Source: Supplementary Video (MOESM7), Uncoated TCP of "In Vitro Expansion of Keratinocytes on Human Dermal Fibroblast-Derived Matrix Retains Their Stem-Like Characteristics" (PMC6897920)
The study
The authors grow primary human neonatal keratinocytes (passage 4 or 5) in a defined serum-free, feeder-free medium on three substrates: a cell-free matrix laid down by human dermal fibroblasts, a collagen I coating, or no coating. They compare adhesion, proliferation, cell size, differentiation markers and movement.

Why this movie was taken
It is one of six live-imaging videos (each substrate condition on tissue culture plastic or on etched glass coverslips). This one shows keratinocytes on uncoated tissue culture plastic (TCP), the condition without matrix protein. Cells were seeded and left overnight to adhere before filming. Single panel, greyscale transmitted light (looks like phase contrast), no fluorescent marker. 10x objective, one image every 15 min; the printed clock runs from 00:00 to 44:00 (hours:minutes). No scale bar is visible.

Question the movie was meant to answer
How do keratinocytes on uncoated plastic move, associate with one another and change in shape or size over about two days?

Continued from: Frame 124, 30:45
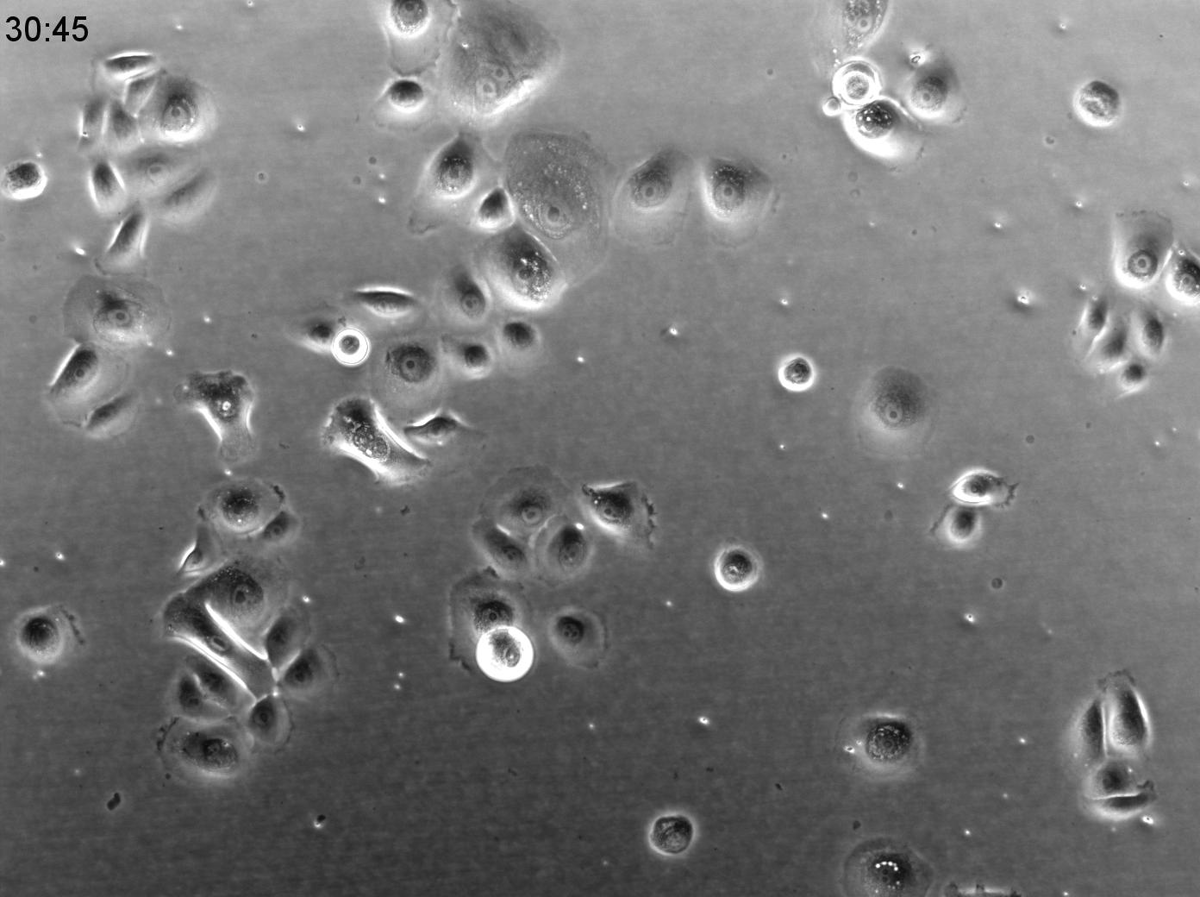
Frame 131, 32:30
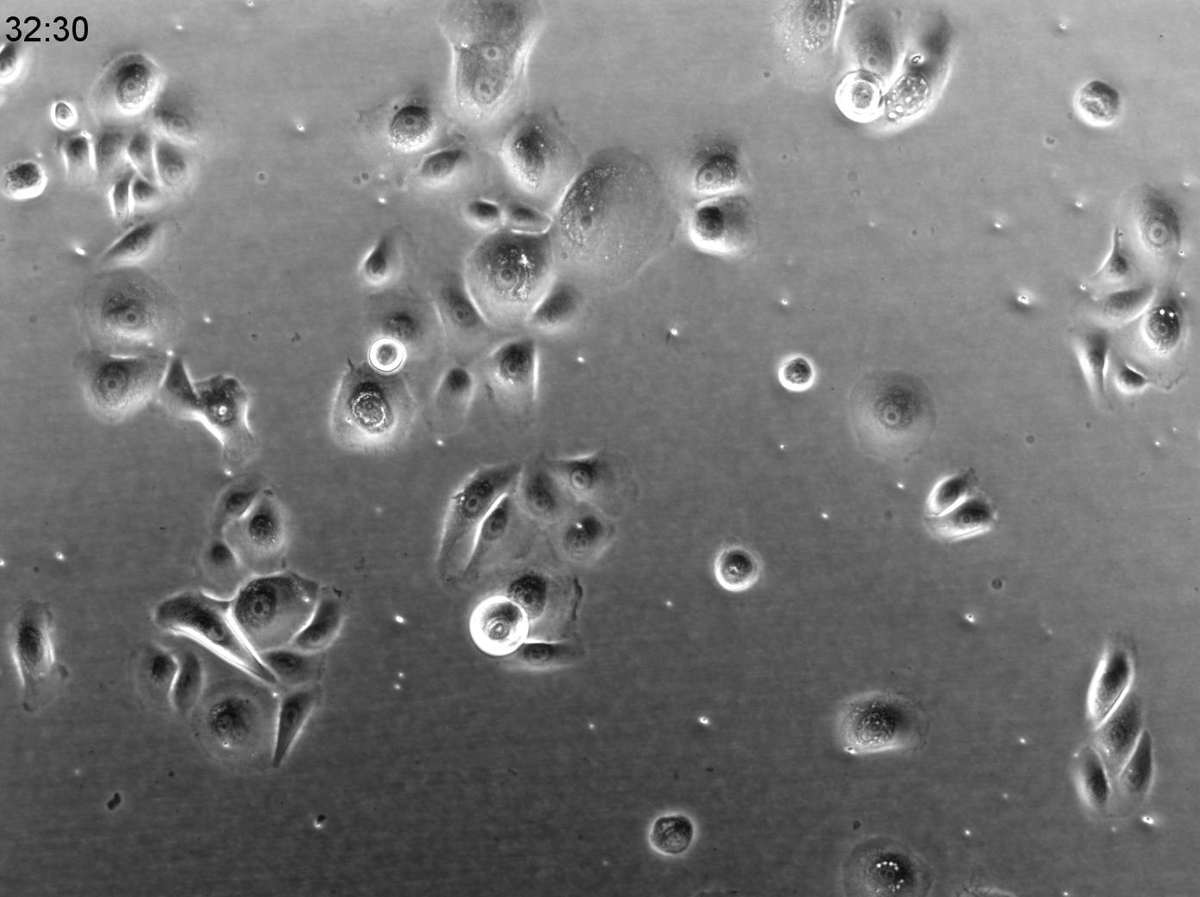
The keratinocytes exchange members between colonies while still dividing, so the earlier burst has slowed rather than ended. One cell pulls out of the lower-central group by 31:15, crosses the bare gap and lies against the upper cluster by 32:00. Over the same period a medium-sized cell, probably with a small companion, makes the opposite journey and joins the lower group. Colony edges therefore neither hold cells in nor keep newcomers out, consistent with immature cadherin contacts.

The small cell wedged between two large ones becomes a doublet by 32:00 and two small cells by 32:15, a clear division. A second doublet appears in the upper-left colony at 32:00, but its daughters are harder to follow.

The stretched, granular cell retracts within about 30 minutes around 31:45, then respreads, probably after its trailing adhesions released. The top-right cell is still round after three hours, which makes normal mitosis less likely, and the central sphere persists at about 23 hours.

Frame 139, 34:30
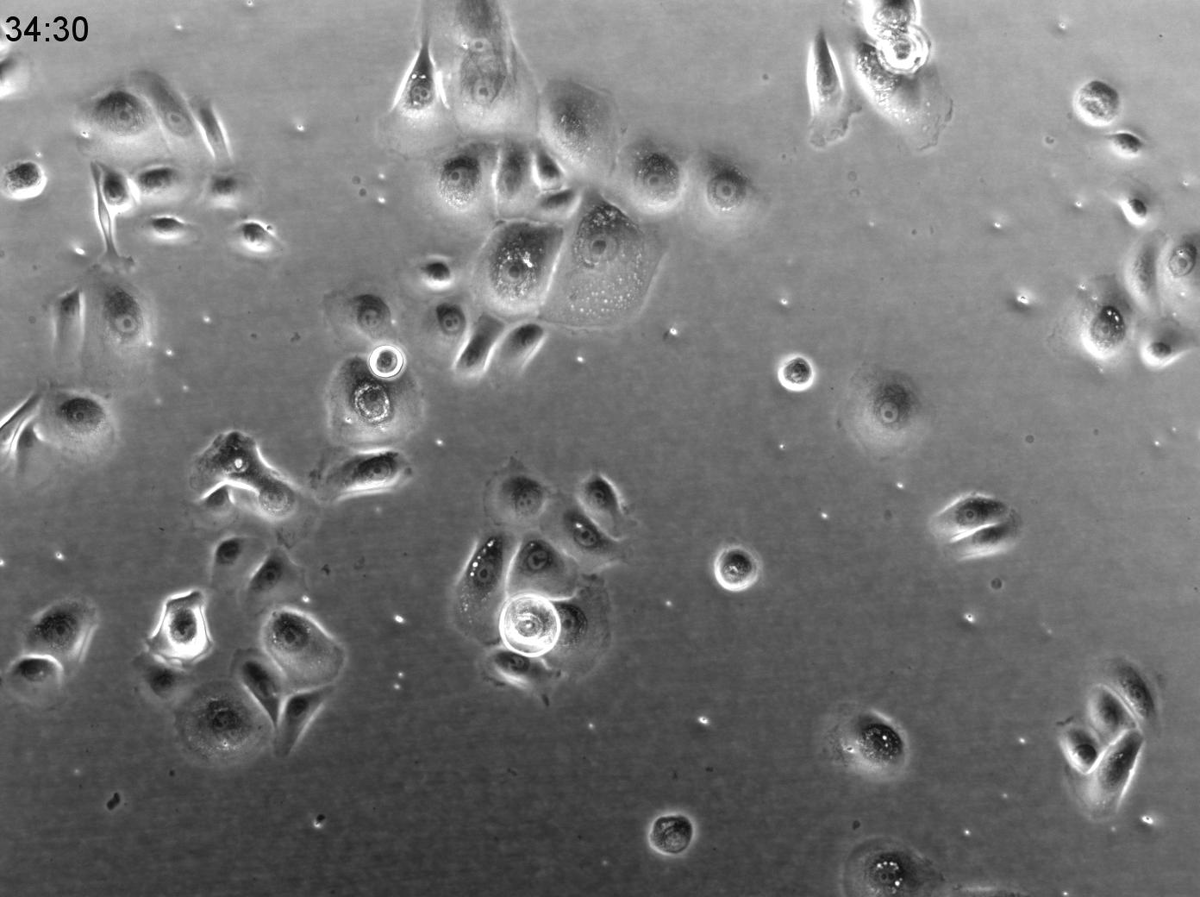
The keratinocytes spend these two hours mostly trading partners, and I see no clear division. A medium-sized cell peels off the upper cluster, stretching by 32:45. It crawls past the large granular cell, which now lies against the small sphere that rounded twice, and across bare plastic to the stationary vacuolated cell by 34:30. That vacuolated cell, almost fixed in place since about 08:00, has itself moved from the left-edge group to the lower-left colony's outliers, so its long stay was not permanent anchorage. A small cell leaves the same colony for an isolated cell at the left, so the pair there formed by migration, not mitosis.

Colonies also tighten: the lower-central cells close around the central sphere, while the pair right of the upper cluster joins it. The two large cells there now share a long, straight border, suggesting tension at a firmer cadherin contact. The upper-left colony, by contrast, loosens. The central sphere, round for over 25 hours, is now about a third wider than when it rounded and mottled inside, which argues for slow death over mitotic arrest.

In the lower-left colony, the long, taut cell loses its tail between 33:45 and 34:15 and contracts into a bright, angular body, probably because actomyosin pull outran its rear adhesion.

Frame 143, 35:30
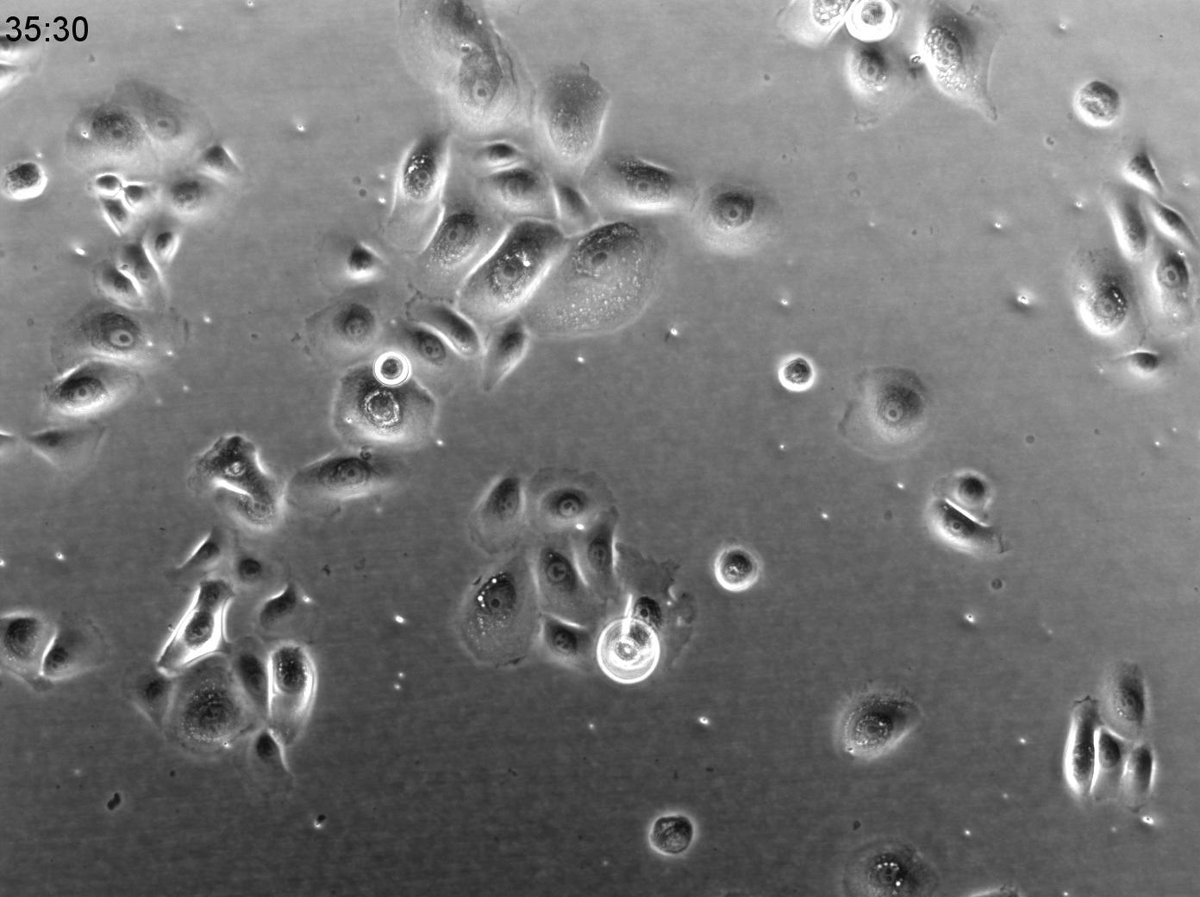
The keratinocytes resume visible division while traction keeps remodelling their groups. In the upper-left colony a cell rounds by 35:00, is a bright sphere at 35:15 and is replaced by two small, touching bodies at 35:30, most likely a fresh mitosis. The top-right cell, by contrast, has stayed round for six hours, so ordinary mitosis is now unlikely there.

The central sphere, round for about 26 hours, is carried out of its colony as its right-hand neighbour pushes a ragged lamella outward and stretches. Their matched movement supports towing through residual contacts, and the tightening I saw around the sphere was temporary.

The angular lower-left cell is again a taut strip by 35:00, so losing its tail did not end its adhesion. A stretched cell beside the upper cluster similarly contracts at 34:45, then moves down and respreads among its neighbours. Tail release probably frees such cells to advance. The long border between the two large cells persists, suggesting a more durable junction.

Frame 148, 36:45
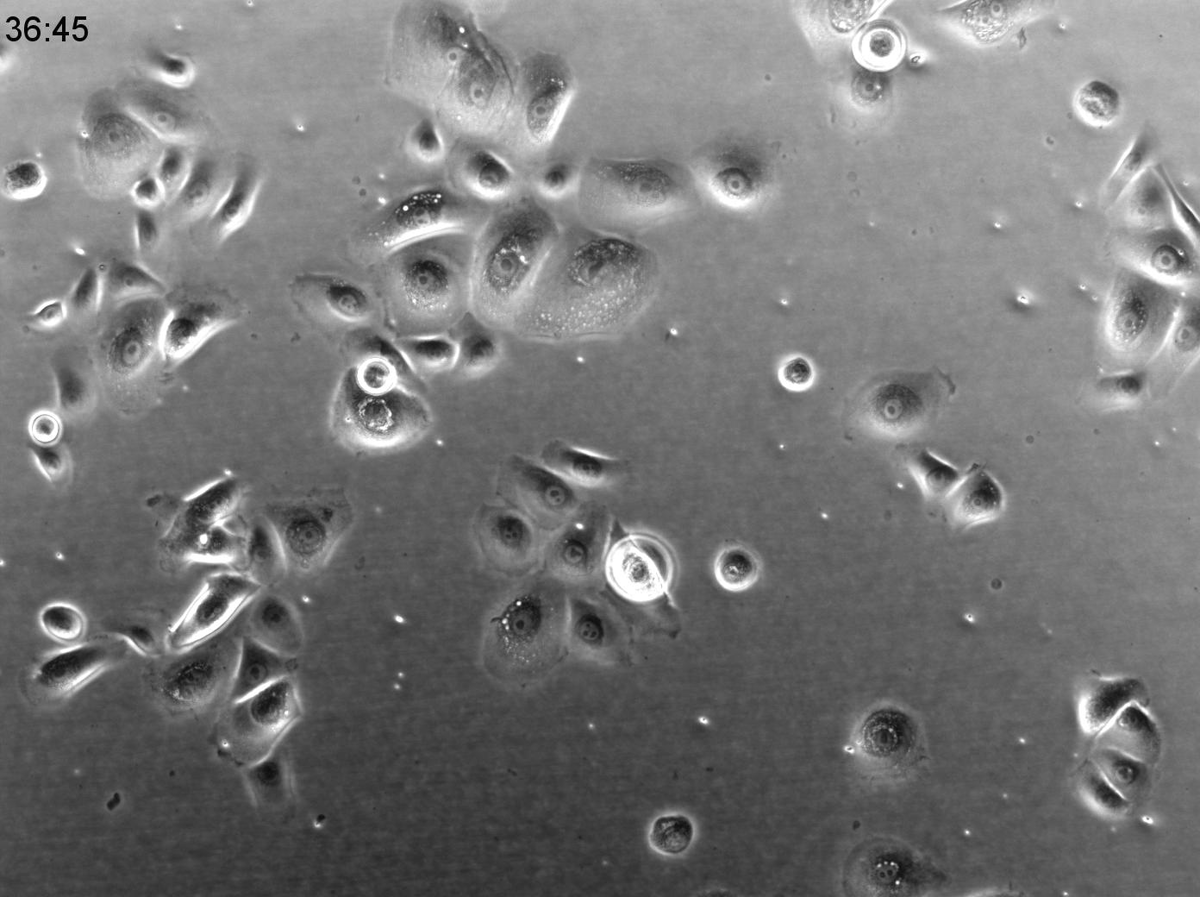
The keratinocytes are probing for neighbours by crawling, and contact does not guarantee capture. The cell carrying the central sphere (now round for about 28 hours) stretches out of its colony, lies against the isolated round cell by 36:15, then returns by 36:45. The sphere stays with it throughout, strong support for passive towing, whereas the isolated round cell never shifts, so no load-bearing junction probably formed there.

Other contacts hold better so far. The elongated cell below the upper cluster crawls into the lower-left colony by 36:15 and spreads there, while the right-centre pair extends toward the large isolated cell. Below them, a polarised solitary cell becomes nearly disc-shaped, probably losing its single leading edge.

In the upper-left colony, the recent doublet gives way to small, spreading cells, supporting mitosis, though exact daughters are hard to trace. One cell at the left edge rounds by 36:30 and another, of the pair below, by 36:45; both are too early to classify. The top-right cell remains round after seven hours in view.

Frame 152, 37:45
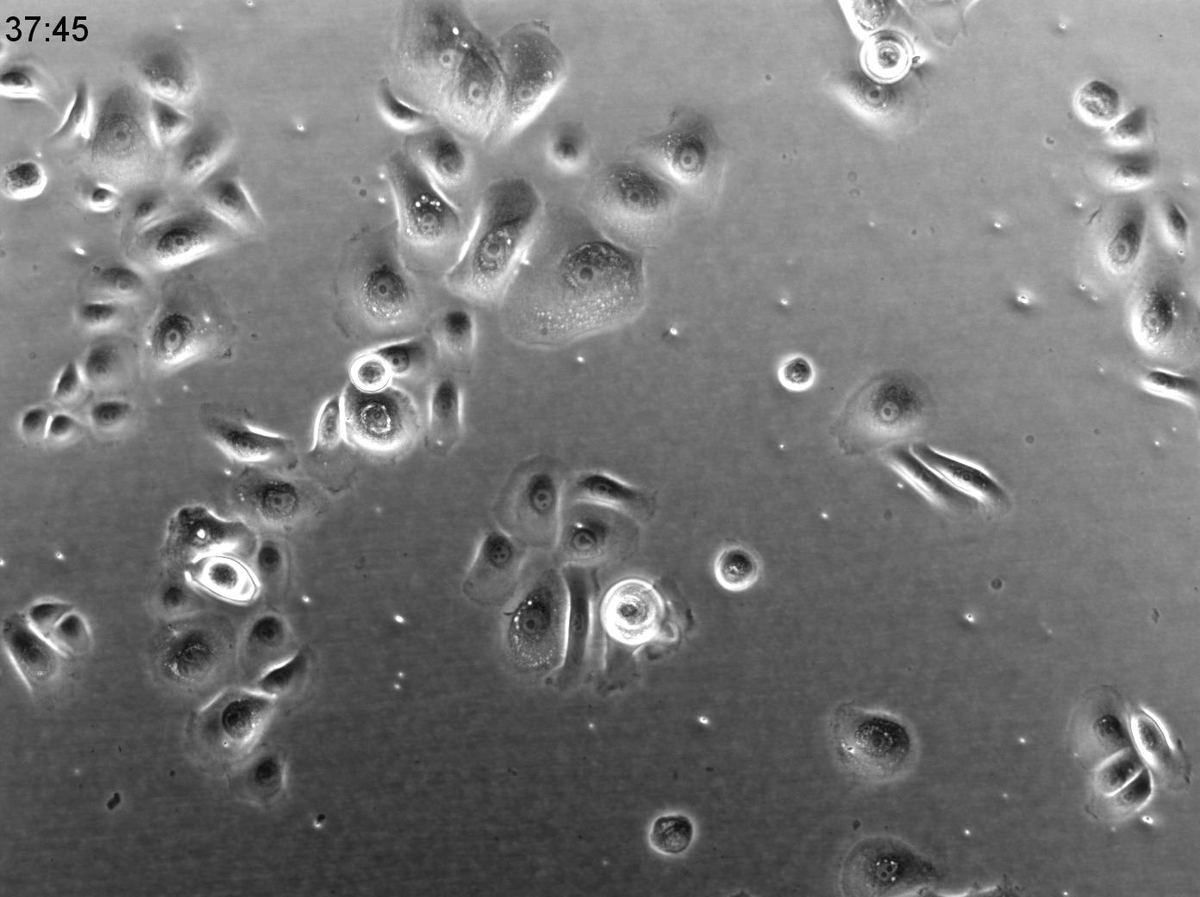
The keratinocytes complete two divisions while the gap between the upper cluster and lower-left colony starts to close. Both left-hand cells I left unclassified prove mitotic: each is a doublet by 37:00 and two small, flattening cells by 37:15. They rounded for under an hour, in sharp contrast to the central sphere (about 29 hours) and the top-right cell (at least eight).

Crawling from both sides narrows the gap. One cell leaves the upper cluster, squeezes beside the vacuolated cell that carries the small sphere, the travelling one rather than the one long stationary, and by 37:45 extends a lamella toward the colony. A stretched colony cell meanwhile pulls upward, contracts at 37:15, re-elongates and spreads. Two small neighbours that had lain together part, one up and one down, so new contacts come alongside lost ones.

The taut lower-left strip again contracts into a bright oval, as expected if actomyosin pull overcomes weak end adhesions; division is not visible there. The right-centre pair stretches into parallel spindles, and the central sphere shifts downward with its ragged-edged carrier, again consistent with towing.

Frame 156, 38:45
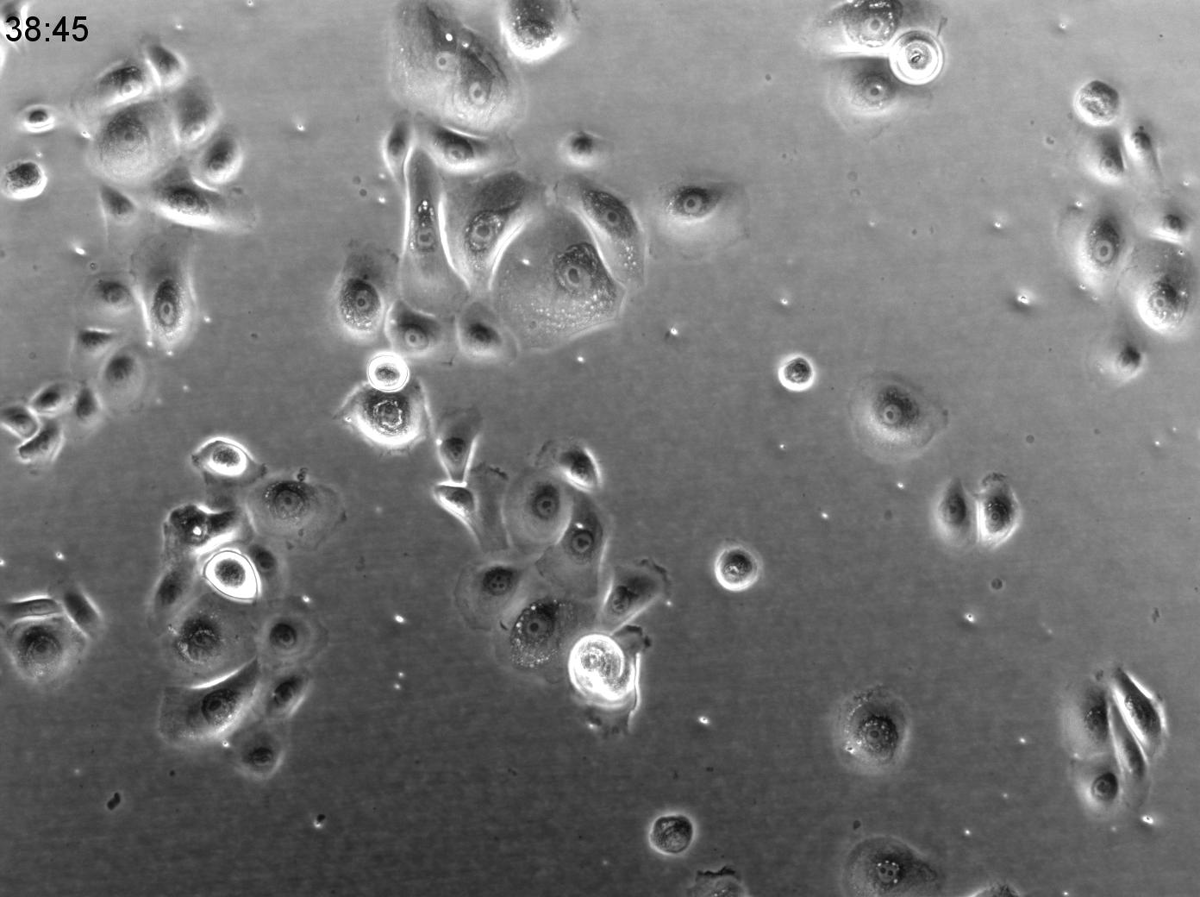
The keratinocytes spend this hour trading neighbours, and I see no clear division. The bridge forming toward the lower-left colony gives way. A stretched colony cell reaches up beside the sphere-carrying vacuolated cell by 38:00–38:15, then withdraws and contracts at the colony's upper edge by 38:45. Two small cells instead leave the vacuolated cell, run side by side across bare plastic by 38:30, and touch the lower-central group with a thin lamella by 38:45. The closing gap I described was therefore temporary. Leading lamellipodia probably find neighbours easily, while young cadherin contacts do not yet hold them.

In the lower-central group, the narrow cell wedged beside the central sphere slips out above it and spreads. The sphere, round for about 30 hours, drifts against the large granular cell, still apparently passive. The right-centre pair leaves its large neighbour and rounds up together, so their mutual contact outlasts that one. In the upper cluster, another cell packs tightly against the large cell, whose long border persists, while the top-right cell stays round after at least nine hours.

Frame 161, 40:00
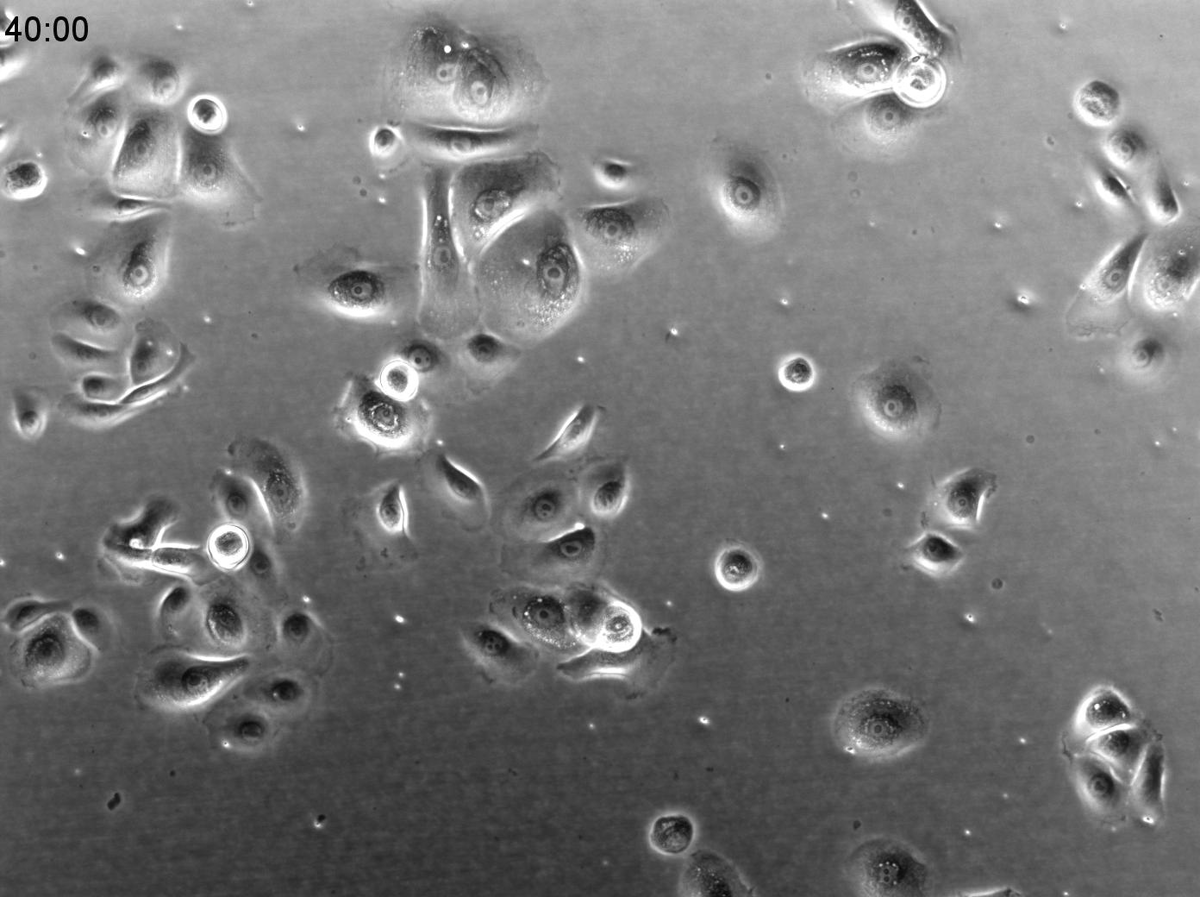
The keratinocytes keep cycling between contact and escape, with some rounding but no clear division. The small cells that reached the lower-central group do not stay: one is back beside the vacuolated cell by 39:00. Three small cells, probably including one from the group, then stretch through the gap, and by 40:00 they have fanned apart on bare plastic. The right-centre pair also pulls apart after 39:30, so the contact I called longer-lasting yields too. Young cadherin contacts probably still lose to each cell's own traction.

Cohesion does improve at lower right, where parallel spindles repack into a compact four-cell group without adding a cell. The central sphere, round for about 31 hours, moves up against the granular cell as its ragged carrier spreads beneath it, again fitting towing.

In the lower-left colony, the bright oval becomes a sphere by 39:45, while a cell in the upper-left colony and a small one beside the upper cluster round by 40:00. Each could be mitosis or lost adhesion. The top-right cell remains round after over ten hours in view.

